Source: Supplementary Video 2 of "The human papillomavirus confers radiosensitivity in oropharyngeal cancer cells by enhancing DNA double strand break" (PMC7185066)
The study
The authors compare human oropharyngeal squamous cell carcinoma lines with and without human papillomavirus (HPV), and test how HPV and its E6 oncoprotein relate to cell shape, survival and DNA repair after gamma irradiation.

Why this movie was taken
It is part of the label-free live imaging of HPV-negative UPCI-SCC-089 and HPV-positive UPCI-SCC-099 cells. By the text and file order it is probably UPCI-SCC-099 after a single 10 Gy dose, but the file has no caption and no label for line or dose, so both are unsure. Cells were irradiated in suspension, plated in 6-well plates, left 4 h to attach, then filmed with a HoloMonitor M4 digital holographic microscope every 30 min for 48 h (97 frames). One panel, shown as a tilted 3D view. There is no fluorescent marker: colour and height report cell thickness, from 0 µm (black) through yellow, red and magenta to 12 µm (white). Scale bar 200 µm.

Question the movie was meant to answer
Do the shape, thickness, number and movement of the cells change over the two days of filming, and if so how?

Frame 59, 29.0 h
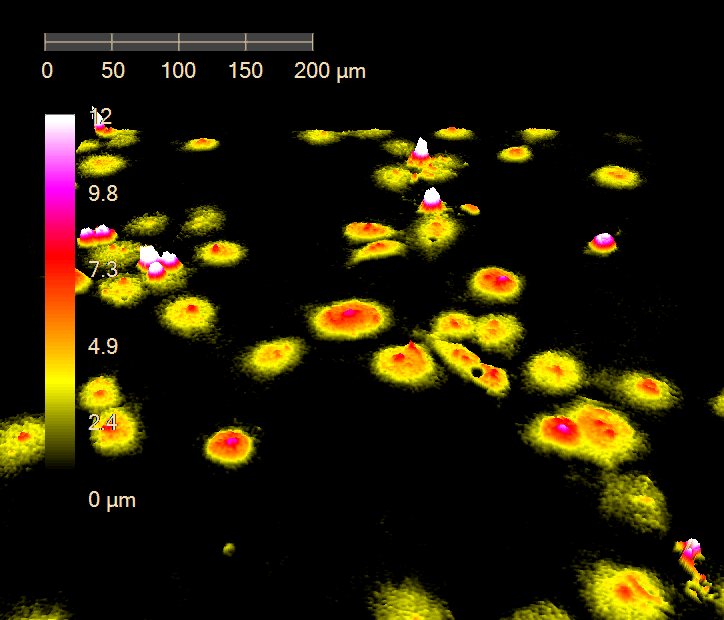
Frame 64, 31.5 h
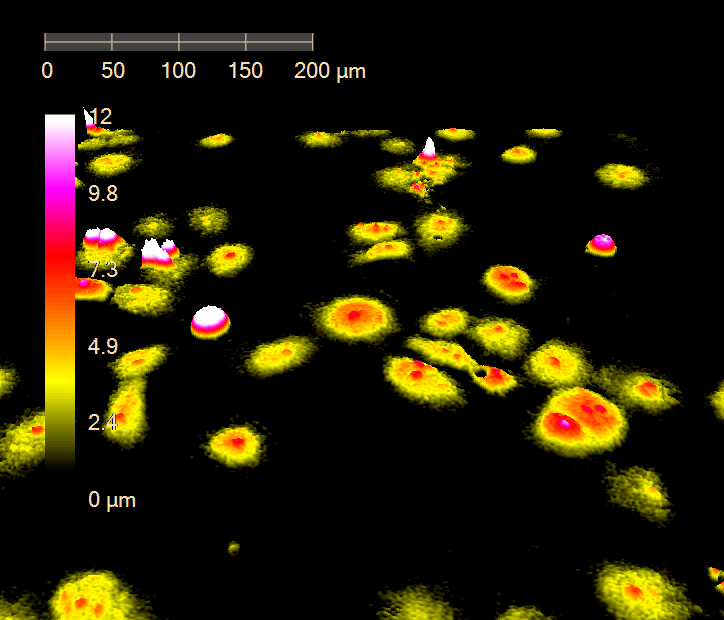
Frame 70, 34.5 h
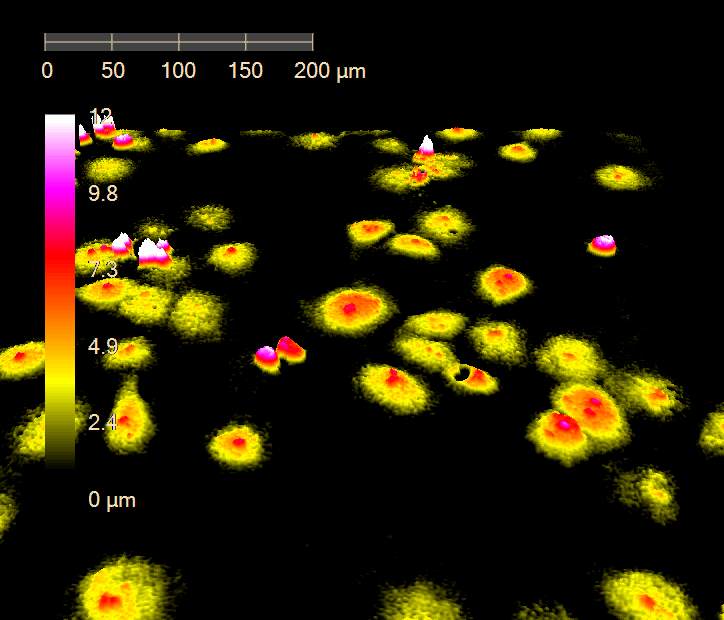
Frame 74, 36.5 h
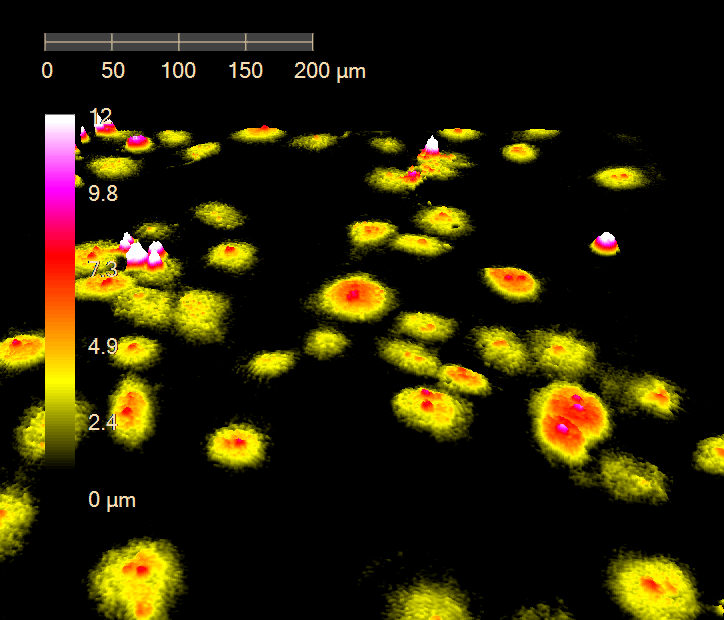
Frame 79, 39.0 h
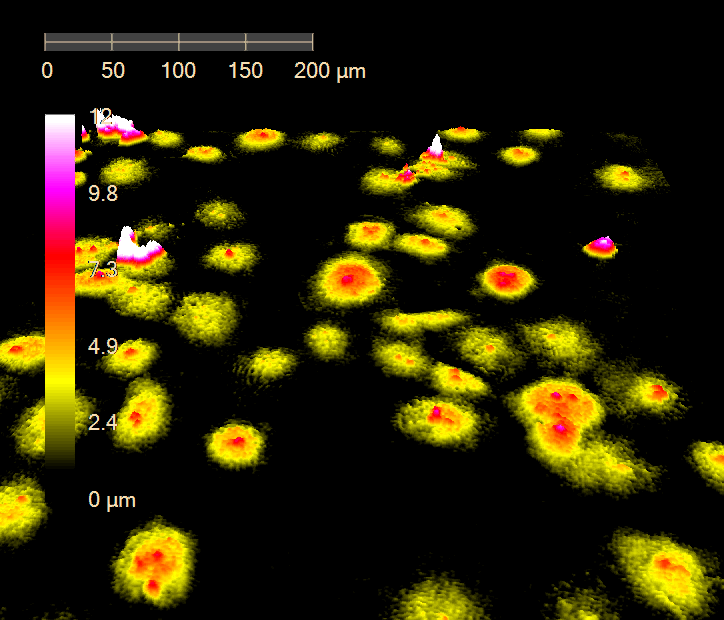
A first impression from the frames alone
Large cell may capture and take up a particle that had not moved for 31 h. Frames: a small bright particle keeps almost the same place from 0 to 31.5 h. The large near-left cell enters at about 30 h. By 32.5 h the particle is gone from its old site, and a small bump sits at the cell's facing edge. By 34 h neither is seen outside the cell, and the cell then shows several thick peaks. Knowledge: epithelial cancer cells can pull in and engulf debris. Inference: a protrusion too thin to register caught it, so one later peak could be engulfed material rather than a nucleolus. The notes do not consider this.

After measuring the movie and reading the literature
A moving cancer cell probably collected nearby debris
In one event, a small stationary speck vanished within a single 30-minute step just as a nearby large cancer cell showed a dense bump on the facing side; the cell probably picked the speck up, but the film cannot show whether it was swallowed.

This is one particle, one cell and one event. Contact and swallowing could not be tested directly, there is no repeat, and the one identity test available, comparing height sums, went against a simple transfer.

Carcinoma cells are part-time scavengers: they can engulf dead cells, slowly and in a small fraction of cells. Did a large flat cell here collect a speck of debris from the dish?

The core event is real. The speck is present in 65 of 65 frames to 32.0 h. It shifted and shrank in the first 7 h, so "had not moved for 31 h" is too strong; afterwards it was essentially fixed, and small later shifts came with field drift. Between 32.0 and 32.5 h it vanished. In that step a dense knob on a thinner neck appeared on the facing edge of the large cell, about 75 px away. The field did not shift, and no isolated speck turned up elsewhere in the next frames.

The knob is not routine. A dense-tip detector gave 31 hits over 395 cell-frames, mostly on a disintegrating cell and a thin cell cut by the frame; this cell gave one in 37 frames. Half an hour earlier faint speckle had spread on the facing side, consistent with an advancing lamella, and at 30.0 h the cell made a long arm that was gone one frame later. I put capture at about 60% and coincidence at about 25%.

Uptake is weaker. From 33.0 h the cell's largest thickness peak steps from 161-255 to roughly 400-680 units, starting near the knob. The same test found such a step in 1 of 7 tracked near-field cells, this one, at exactly this frame. But the speck measured 138 units, the knob 373 and the new peak 583, so the speck alone accounts for neither. Other cells have comparable peaks, this cell already had several, and it was partly outside the image until about 35.5 h, so a nucleolus coming into view could mimic the step. A height map cannot separate inside from on top. I put internalisation near 30%.

The source paper does not mention this in its text, Figures 1-3 or supplement. The companion movie is too crowded to test it. Figures 1A and 2A suggest this film may be HPV-negative SCC-089; that is inference, so no link to HPV or radiation is claimed.

At most this is one unlabelled example of known non-professional phagocytosis. Raw phase images at short intervals, or fluorescent debris with a membrane dye, would decide it.

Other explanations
1. Coincidence: the particle detached and floated off while the cell made an ordinary ruffle (about 25%). For: a floating particle would leave focus; knob 2.7 times the particle; a faint lamella precedes loss. Against: attachment for about 25 h, then loss in the one step with this cell's only dense knob.
2. Contact without uptake: dislodged, or carried on the dorsal surface (about 30%, overlapping with capture). For: height maps cannot separate on top from inside. Against: nothing in the data.
3. The later thick peak is a nucleolus or organelle coming into view or rising (about 55% for that peak alone). For: the cell is cut by the image bottom until about frame 72; comparable peaks in other cells; 4.2 times the particle. Against: the step falls exactly at frame 67, 1 of 7 tracks; a thick body in the rear tail at frames 74-79, possibly the same one, is clear of the nucleolus-like pair.
4. Rendering, drift or spliced-frame artefact (under 3%). Against: shift under 0.3 px, field correlation 0.92; neighbouring cells continuous.

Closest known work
NEAREST: PMC7648987 (opened, passages): living epithelial and tumour cells, with a head and neck line among those cultured, engulf heat-killed cells within 2-10 h; tumour lines mean 1.2%. Same: non-professional phagocytosis. Differs: whole dead cells and fluorescent dyes. What is left as new is only the possible reach-and-retrieve of a small, long-adhered particle within 30 min, seen label-free, once.
PMC6695441 (opened, passages): 21 normal tissue lines engulf necrotic cells; cites the same in cancer cells. Differs: normal cells, whole targets.
PMC13522565 (opened, passages): zebrafish epithelium takes up apoptotic targets by phagocytic cups, and epithelial arms push and move targets. Differs: in vivo, labelled; arms push rather than pull.
PMC13101642 (opened, passages): HoloMonitor M4 follows nanoparticle uptake by MCF-7 through surface roughness. Differs: nanoparticles, one frame per minute, roughness readout.
PMC4609350 (opened, only title block returned; abstract): cell-in-cell events in head and neck tumours.
PMC7864402 (abstract only): non-professional phagocytosis and the cell cycle.

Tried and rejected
Phase-correlation drift with overlays in view returned zeros because of fixed labels; redone with overlays cropped. A first drift and appendage script failed on a library argument. The first appendage detector was too permissive (355 hits right of x=330); replaced by the dense-tip test. Height-sum matching of particle, knob and third peak failed. Cell volume before and after was not used because the cell is cut by the image bottom. Micrometre distances are not given because the tilted view has no usable scale at the near edge. The other movie could not serve as control.

